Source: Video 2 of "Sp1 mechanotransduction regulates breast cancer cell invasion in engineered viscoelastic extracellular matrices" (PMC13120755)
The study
The authors embed human breast cells in 3D alginate-collagen I hydrogels whose stiffness (soft or stiff), stress relaxation (slow or fast) and collagen density (low, 0.5 mg/ml, or high, 2 mg/ml) are set independently, giving eight matrix conditions, and compare how the cells behave.

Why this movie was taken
It belongs to the cell migration assay, apparently one movie per matrix. The file has no condition label; from the order of the videos cited in the text it is most likely the stiff, slow-relaxing, low-collagen gel. Single MDA-MB-231 cells, untreated, were stained with the membrane dye R18 (white) and filmed from day 2 after embedding on a confocal microscope, 10x air objective. Single panel; frames are maximum projections of a 100 µm thick stack. Recording lasted about 16 h. The printed clock runs only from 0:00:00 to 0:01:06 over about 67 distinct frames, so it probably counts frames, not real time. Scale bar 200 µm.

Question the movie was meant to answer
How do individual cells in this matrix move and change shape over the recording, if at all?

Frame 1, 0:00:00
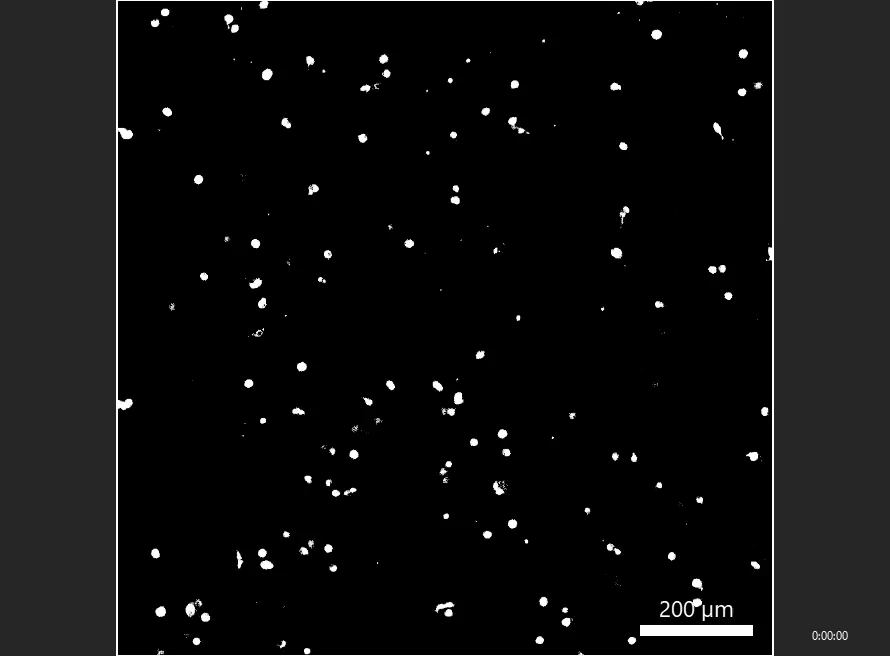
These are single MDA-MB-231 cells, a mesenchymal-like, invasive breast cancer line, two days after being sealed inside an alginate-collagen I gel. Collagen offers the cells integrin ligands, through which actomyosin can pull. Alginate lacks such ligands, and mammalian proteases cannot cut it; its mesh is typically nanometre-scale, far smaller than a nucleus. In other 3D matrices these cells spread and migrate by extending actin-rich protrusions, gripping fibres and digesting or squeezing through gaps. Here they would have to push the network aside, which depends on how stiff it is and how quickly and permanently it yields under load. In alginate-basement-membrane gels that yield poorly, these cells mostly stay round (PMC6175826). If this is the stiff, slow-relaxing, low-collagen gel, as seems likely, cells have few anchors and strong, lasting confinement. The recording tests whether they can still move or change shape.

At the outset most cells are unspread: R18 outlines compact, rounded bodies, mostly 11-19 µm across, scattered singly with some close pairs, though cells at different depths can appear adjacent in the projection. A minority are oval or tapered, including a spindle-like cell near the lower left, so confinement does not impose one shape. Speckled, faint bodies and small particles may be poorly stained or deeper cells, or fragments of dying ones. One frame cannot show motility: a round cell may be trapped, dividing, dying or amoeboid.

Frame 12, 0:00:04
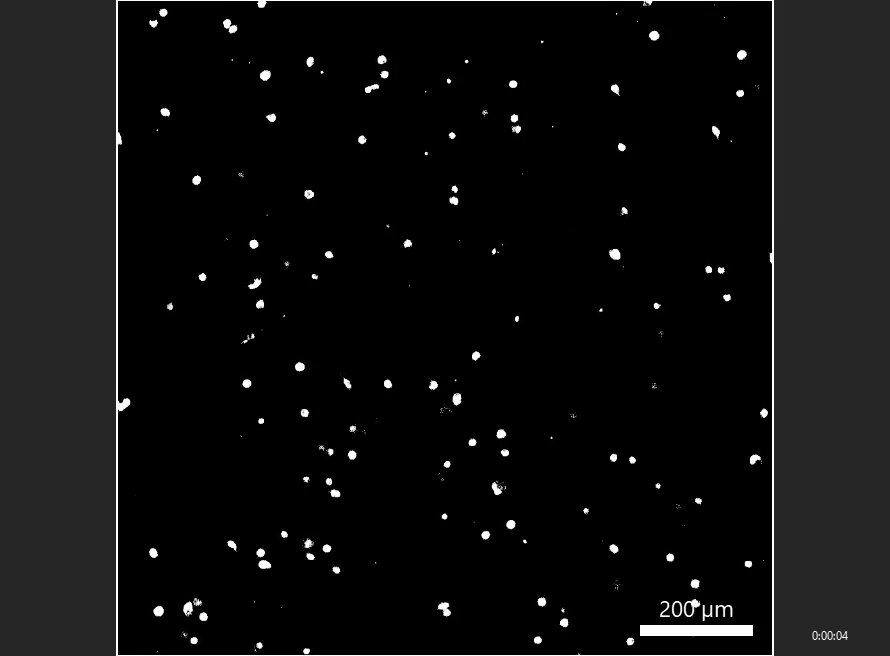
A minority of the cells are migrating, while most round cells hold both shape and place apart from a small shift shared by the whole field, probably drift. If 67 frames span 16 h, this interval is about an hour. In the left-centre of the field, one cell travels steadily some 45 µm, tapered for most of the way. Another, in the upper left, lengthens into an irregular, forked shape, then compacts roughly 20 µm from its start. The lower-left spindle cell also advances and shortens to an oval, so its elongation was a transient phase.

Such stretching followed by compaction fits a cycle in which actin pushes out a protrusion, integrins grip sparse collagen and myosin pulls the body after it, although R18 shows only membrane. Since enzymes cannot cut alginate, moving cells probably either occupy collagen-richer or looser pockets or force openings mechanically, as these cells do without proteases in nanoporous alginate gels that deform permanently (PMC6175826). The still cells may lack anchors or space, or be non-viable. Confinement is therefore not absolute, whichever gel this is.

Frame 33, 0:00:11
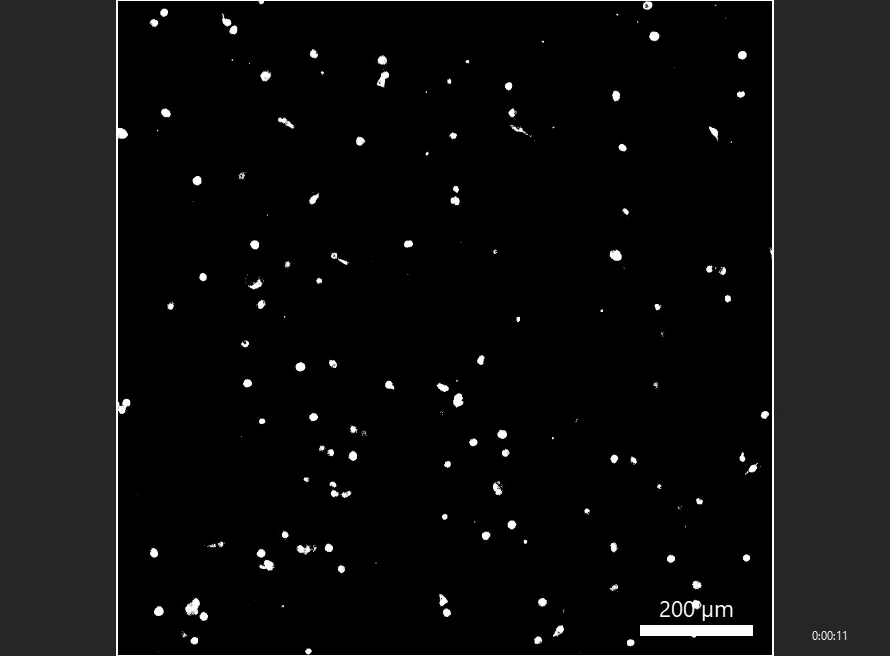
More cells now polarise, including some that had looked inert: several round cells send out processes, so at least part of the still population was viable and paused rather than dead or permanently trapped. In the left-centre, one extends a thin process of about 25-30 µm, then holds it for most of the interval while its body barely moves and looks smaller. Membrane and cytoplasm have probably entered a narrow gap that the nucleus cannot yet pass.

Nearer the top, another cell protrudes first and its body follows, ending elongated some 25-30 µm away. The cell that was tapered in the centre-left stretches, advances about 40 µm and rounds up, while the lower-left cell, previously oval, lengthens again as it moves. These sequences support the stretch-and-compact cycle and suggest that cells repeat it, with pauses. An irregular body at the right edge resolves into two, either by separation of neighbours or by division. Most cells remain round and in place.

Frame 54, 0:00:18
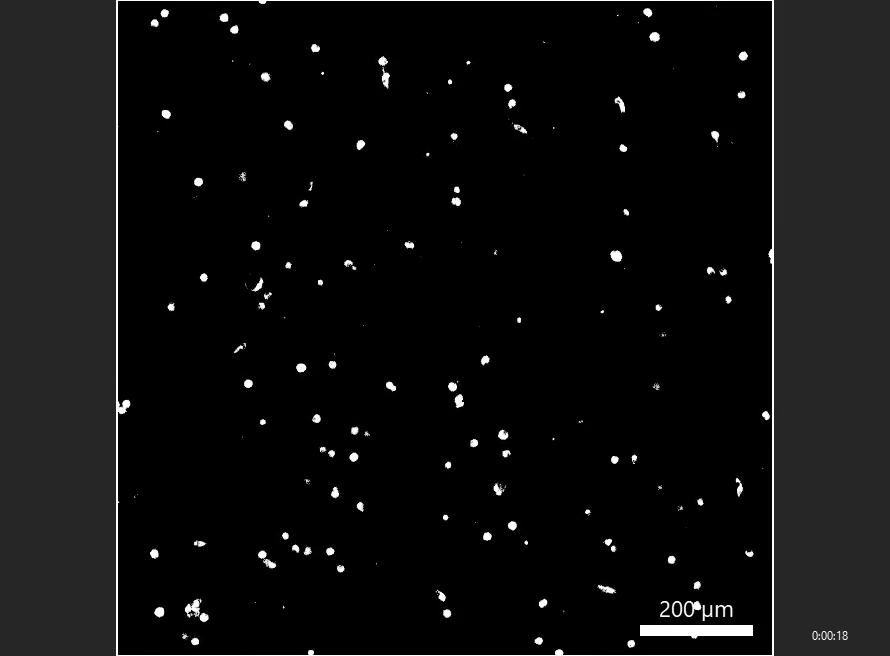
The cell that had been holding out a thin process in the left-centre now completes its move: the old body fades while membrane fills the process, then a compact cell sits about 30 µm on, where the tip had been. This supports the earlier guess that a slow-passing rear, probably the nucleus, was the limiting step.

The two bodies that had come apart at the right edge now behave as independent motile cells: both elongate and they part by over 50 µm, the lower one travelling about 40 µm toward the lower right of the field. This rules out a passive fragment, but not whether they were daughters or neighbours.

A cell in the lower-centre-left cluster repeats the cycle faster, stretching and then rounding up about 30 µm away. The lower-left migrant advances another 35 µm or so and shortens, while a tapered cell near the top left rounds up with little displacement, so shape change and travel can be uncoupled.

Other cells are starting up: a long-round cell in the upper right becomes a curved, elongated body. The irregular body near the bottom left resolves briefly into two lobes that end touching again; R18 cannot tell division from two neighbours or one constricted cell. Most round cells stay put, so movement remains intermittent and confined to a minority.

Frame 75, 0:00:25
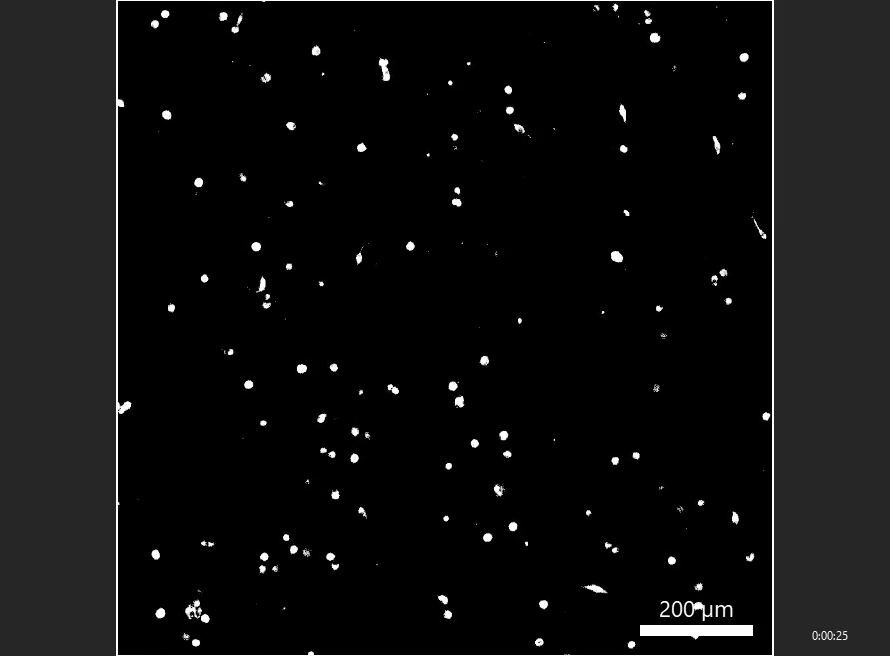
The migrants keep cycling, and one at the lower right now shows a full cycle: it starts elongated, shortens to a compact body, sends out a new process in the same direction, and ends elongated about 55 µm from its start. Keeping one direction across a contraction suggests that its front-rear polarity survives, or that it follows a track such as a collagen-rich path or loose seam.

At the right edge, a cell enters with a long, thin process leading and its thicker body still behind, which again fits a nucleus-limited rear. The spindle near the bottom instead advances about 20 µm without rounding up, so contraction to a sphere is not obligatory; front extension and rear retraction can run together.

Recruitment continues too. In the upper right, a round cell with a short process becomes a spindle, and a cell in the left-centre moves about 20 µm while extending a fine process. Most round cells still hold position, perhaps lacking anchorage or passable space.

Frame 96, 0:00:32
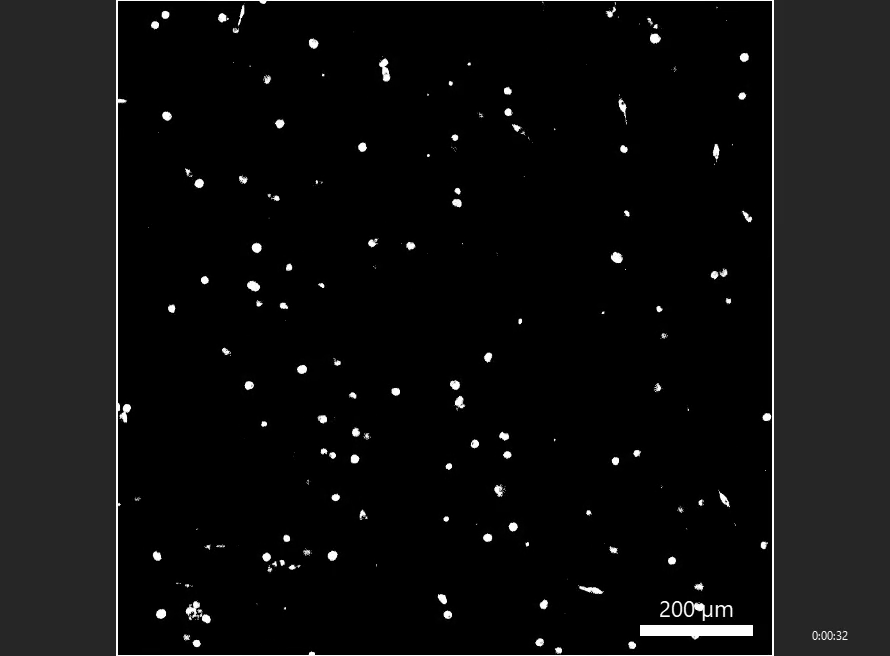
Rear advance, rather than protrusion, again sets the pace. The left-centre cell with a fine process keeps it extended through most of the interval while its body stays behind, then quickly compacts at the tip, about 35 µm away. The cell that entered at the right edge does the same more gradually, its trailing body catching up with its process about 30 µm on. Both fit actomyosin contraction eventually forcing the nucleus through a tight gap, though R18 does not show it.

The lower-right migrant turns back instead. After a short pause it sends a long process out of its former rear, and its body follows about 40 µm along a new line, roughly 140° from its earlier heading. Its front-rear polarity is therefore not fixed, and it is not simply running on along one track; resistance ahead may have stopped it. A tapered cell in the left-centre rounds up almost in place and becomes a broad, two-lobed body; this could be a pause or early division.

In the lower-left cluster, one compact cell stretches toward two fainter neighbours, and several faint pieces then lie among them. It may be threading a narrow path with its thin parts below the display threshold, dividing, or fragmenting as it dies. Most round cells remain still.

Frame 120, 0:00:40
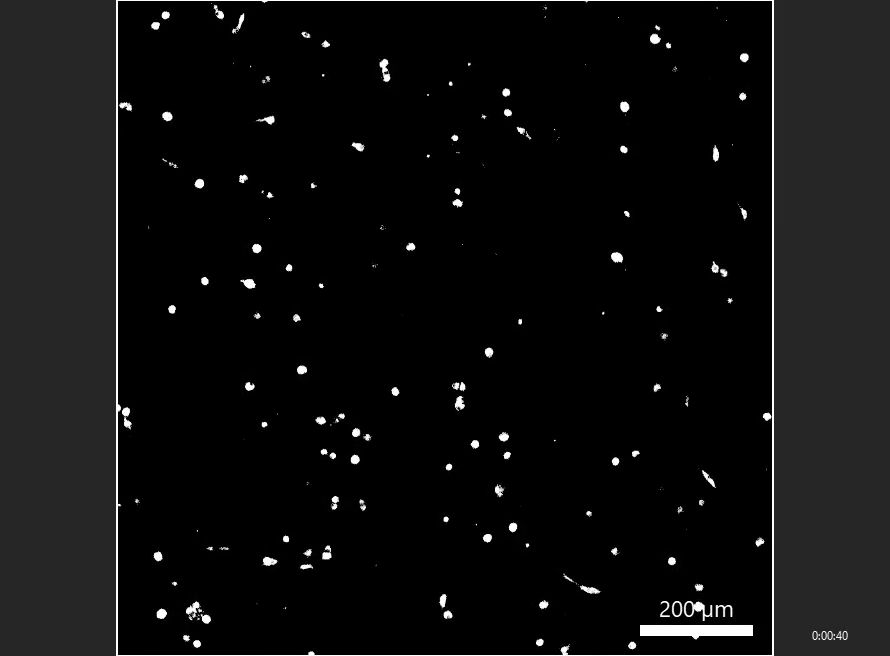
Some cells now appear to be dividing as well as migrating. In the upper left, a large round cell becomes two tapered bodies that draw about 40 µm apart. In the lower half, two other round cells become close pairs that stay put. Daughter formation fits best, especially for the separating pair, but without a nuclear marker, constricted single cells remain possible. An upper-right spindle also keeps its shape until late, then rounds up in place, by contraction or mitotic rounding.

The lower-right migrant stretches so thin that it briefly looks split, then regathers about 45 µm on, still following the line it took when it turned back. This shows that apparent breaks can be thin, undetected membrane. In the lower-left cluster, the pieces resolve into an elongated body and a compact one that meets a round neighbour. That argues against fragmentation by death, although the crowding hides which of them the compact cell became.

Protrusion does not guarantee a long step: a round upper-left cell repeatedly extends and withdraws a short process while its body creeps only about 20 µm. In permanently deformable alginate gels, such repeated protrusions widen openings before these cells migrate (PMC6175826). The bottom spindle meanwhile sends out a long process without advancing its body.

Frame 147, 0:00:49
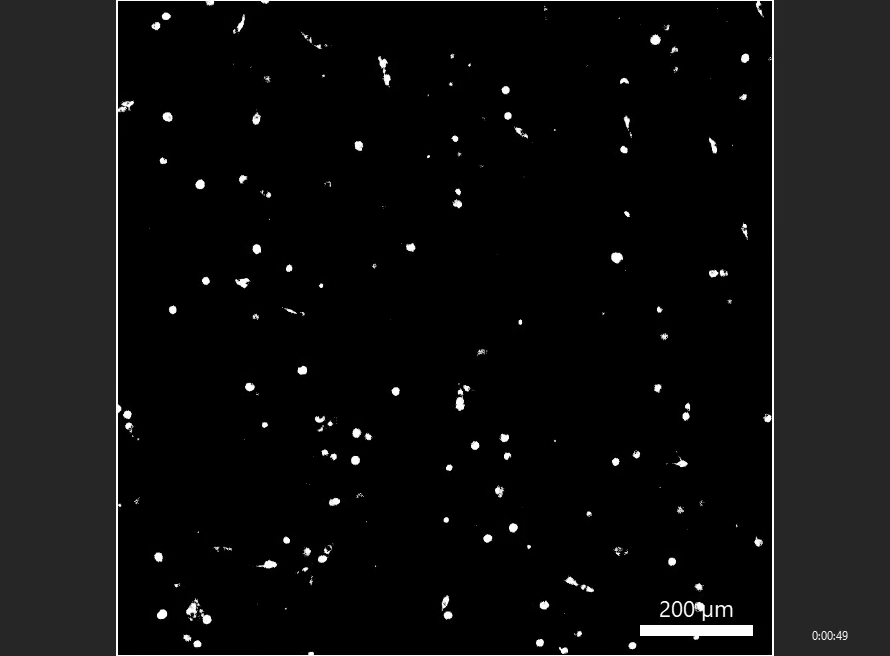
The upper-right cell that had rounded up has probably divided: it holds its round shape briefly, then gives way to two bodies that move in opposite directions, ending about 70 µm apart, the lower one tapered. Independent movement favours mitotic rounding over simple contraction, though R18 shows no chromosomes. MDA-MB-231 cells can therefore probably regain motility soon after division in this gel.

The bottom spindle now makes use of the process it had extended. Cell material shifts into it, giving a dumbbell with a narrow waist, and the front lobe becomes the larger while the rear shrinks. This fits contents being squeezed through a constriction, possibly with the nucleus passing too.

The lower-right migrant covers another 55 µm or so and shortens into an irregular body with fine processes, perhaps probing for collagen grips. The right-edge migrant, in contrast, reverses: it stretches backward and retreats about 30 µm, a second case of polarity flipping between steps. Recruitment continues: one round left-centre cell becomes a thin streak, while a central one tapers, then fades, by thinning, leaving the imaged depth or dying. Most round cells remain still.

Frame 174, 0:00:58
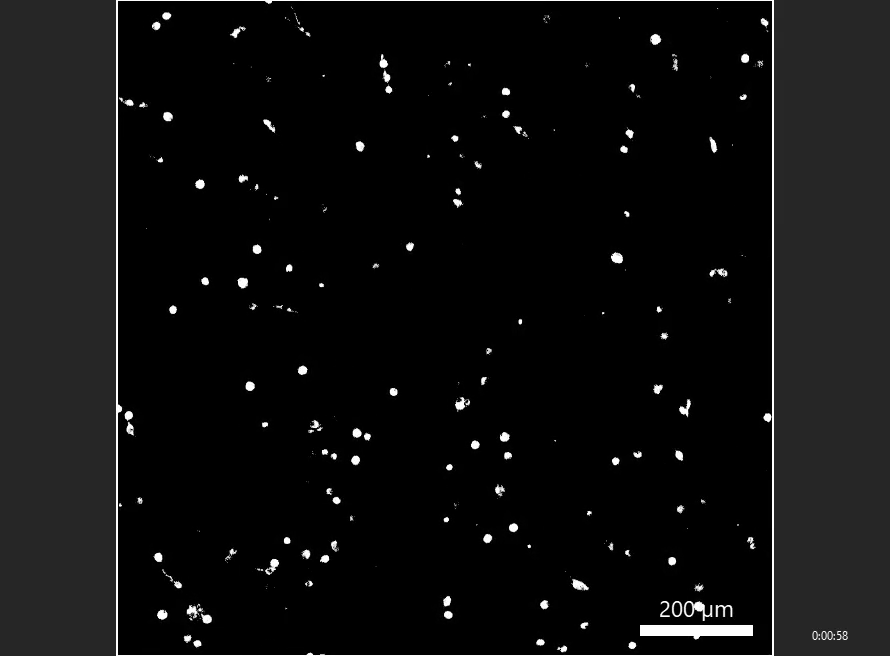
Several travelling cells now contract and slow down. The lower-right migrant withdraws its fine processes into a compact, tapered body and gains only 10-15 µm, so its probing has not yet produced another long step; its persistence is not constant speed. The right-edge migrant retreats a further 35 µm or so, shrinks and fades, probably leaving the imaged depth. The bottom dumbbell loses its waist and becomes one oval body, supporting a single cell whose contents have regathered, rather than two daughters. In the left-centre, an irregular cell rounds up in place.

Other cells are in the opposite phase. Near the bottom left, a process leaves the edge of a speckled cluster, meets a small body ahead and forms a thin strand roughly 45 µm long, then gathers membrane at one end while keeping a tail. One cell threading a narrow path would look like this, but so could two in line. An upper-left cell holds nearly still, then quickly stretches and advances about 25 µm.

Near the centre, one of the two bodies into which a round cell had earlier split sets off alone and travels about 35 µm, while its sibling stays and merges in outline with an irregular neighbour. This is probably a second daughter becoming motile, after a delay, rather than a passive fragment. The upper-right daughters keep changing shape, but most round cells remain still.

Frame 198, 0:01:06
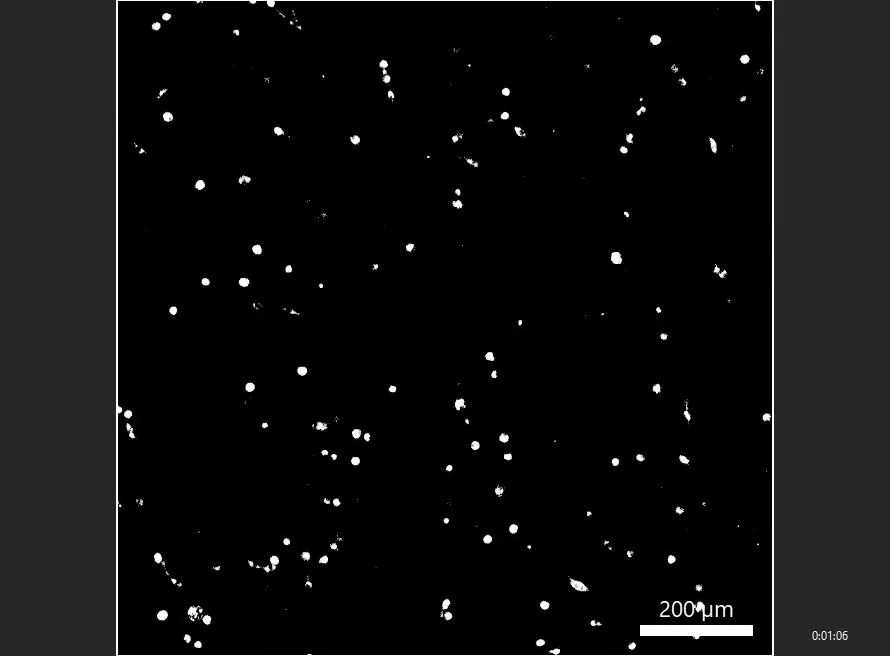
As the recording ends, the cells are still moving intermittently, with no sign of a general stop. Near the left edge, a cell that has just parted from a larger neighbour gains roughly 40 µm, staying compact with only short processes until it stretches at the end, so a long held process is not always needed. An upper-right cell, probably one of the earlier daughters, stretches and travels a similar distance, while the elongated upper-left cell contracts into a rounder body some 20 µm on. A round neighbour that had earlier made only small, short-lived protrusions deforms briefly into a dumbbell, shifts about 15 µm and rounds up again. A round outline therefore does not mean permanent immobility, and short squeezes could be missed if only the endpoints were compared.

Elsewhere, the strand-like cells in the left-centre and near the bottom left make little net advance with their bodies, as if adhesion or a tight gap holds the rear; the bottom-left strand's tip nevertheless lengthens until it reaches a round cell. Near the centre, the small traveller ends compact, and the round cell beside it that had faded becomes bright and round again, so its fading was not death.

Most round cells have barely moved. Collagen grip, local pore space and cell state could each explain this split; without matrix or nuclear labels, the movie cannot separate them.

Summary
MDA-MB-231 cells in this alginate-collagen gel migrate intermittently, and only a minority travel far. At 0:00:00 most are compact and round. By 0:00:04 a few move, and between 0:00:11 and 0:00:32 more polarise. The usual sequence is a thin process, a delay, then compaction of the body some 20-40 µm on. This fits actin-driven protrusion, integrin grip on collagen and myosin-driven rear retraction, with the nucleus probably limiting passage, though none of these was labelled. Enzymes cannot cut alginate, so cells presumably use collagen-richer or looser paths or force openings, as they do in permanently deformable alginate gels (PMC6175826). The lower-right migrant takes long steps from 0:00:11 to 0:00:49, but turns back between 0:00:25 and 0:00:32, and slows by 0:00:58; a right-edge migrant also reverses. Some protrusions are withdrawn, and the spindle near the bottom advances through a dumbbell shape (0:00:40-0:00:58), so neither travel nor full rounding is obligatory. Probable divisions appear from 0:00:32 to 0:00:49. Cells still move at 0:01:06, while most round cells remain in place.

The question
Most cells stay round and barely move; a minority alternate between elongated and compact shapes while advancing in steps. Of 69 bodies that could be followed throughout, 47 stayed within 15 µm of their start and 10 went beyond 30 µm; fast movers are lost most easily, so this undercounts them. The movie shows the behaviour clearly in 0:00:11-0:00:18 (process held, then body at its tip), 0:00:18-0:00:49 (lower-right migrant) and 0:00:58-0:01:06 (brief deformation of a round cell). It answers the question only partly. Projection hides movement in depth, thin membrane can drop below display threshold, and viability is unmarked. The clock is probably a frame count, so speeds are approximate. In two companion movies followed the same way, 1 of 44 and 0 of 61 bodies went beyond 30 µm, so matrices may differ, but without condition labels this cannot show whether stiffness, relaxation or collagen sets the behaviour.

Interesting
1. The body lags behind a held process, then catches up (0:00:11-0:00:18, 0:00:25-0:00:32). Nuclear passage may limit speed. The lag is clear, the cause moderately likely. Test with a nuclear label, lamin A/C depletion and myosin inhibition.

2. Two migrants reverse. The lower-right one sends a process from its former rear after 0:00:25, then covers about 140 µm on a nearly straight new line by 0:00:49; the right-edge one turns back after about 0:00:40. Neither retraces its own path, so polarity may flip when the gel ahead resists, rather than cells returning along one channel. The reversals are certain, the cause unknown. Image collagen by reflectance with tracer beads and a polarity or actin reporter.

3. Three round cells each become two bodies, followed by separation: upper left (about 40 µm apart by 0:00:40), upper right (about 70 µm by 0:00:49) and central, where one sets off only after about 0:00:49. Division may open space or reset motility, letting daughters migrate soon afterwards. Division is probable, its causal role speculative. Film H2B-labelled cells with matrix beads, and compare daughter motility with and without mitotic arrest.

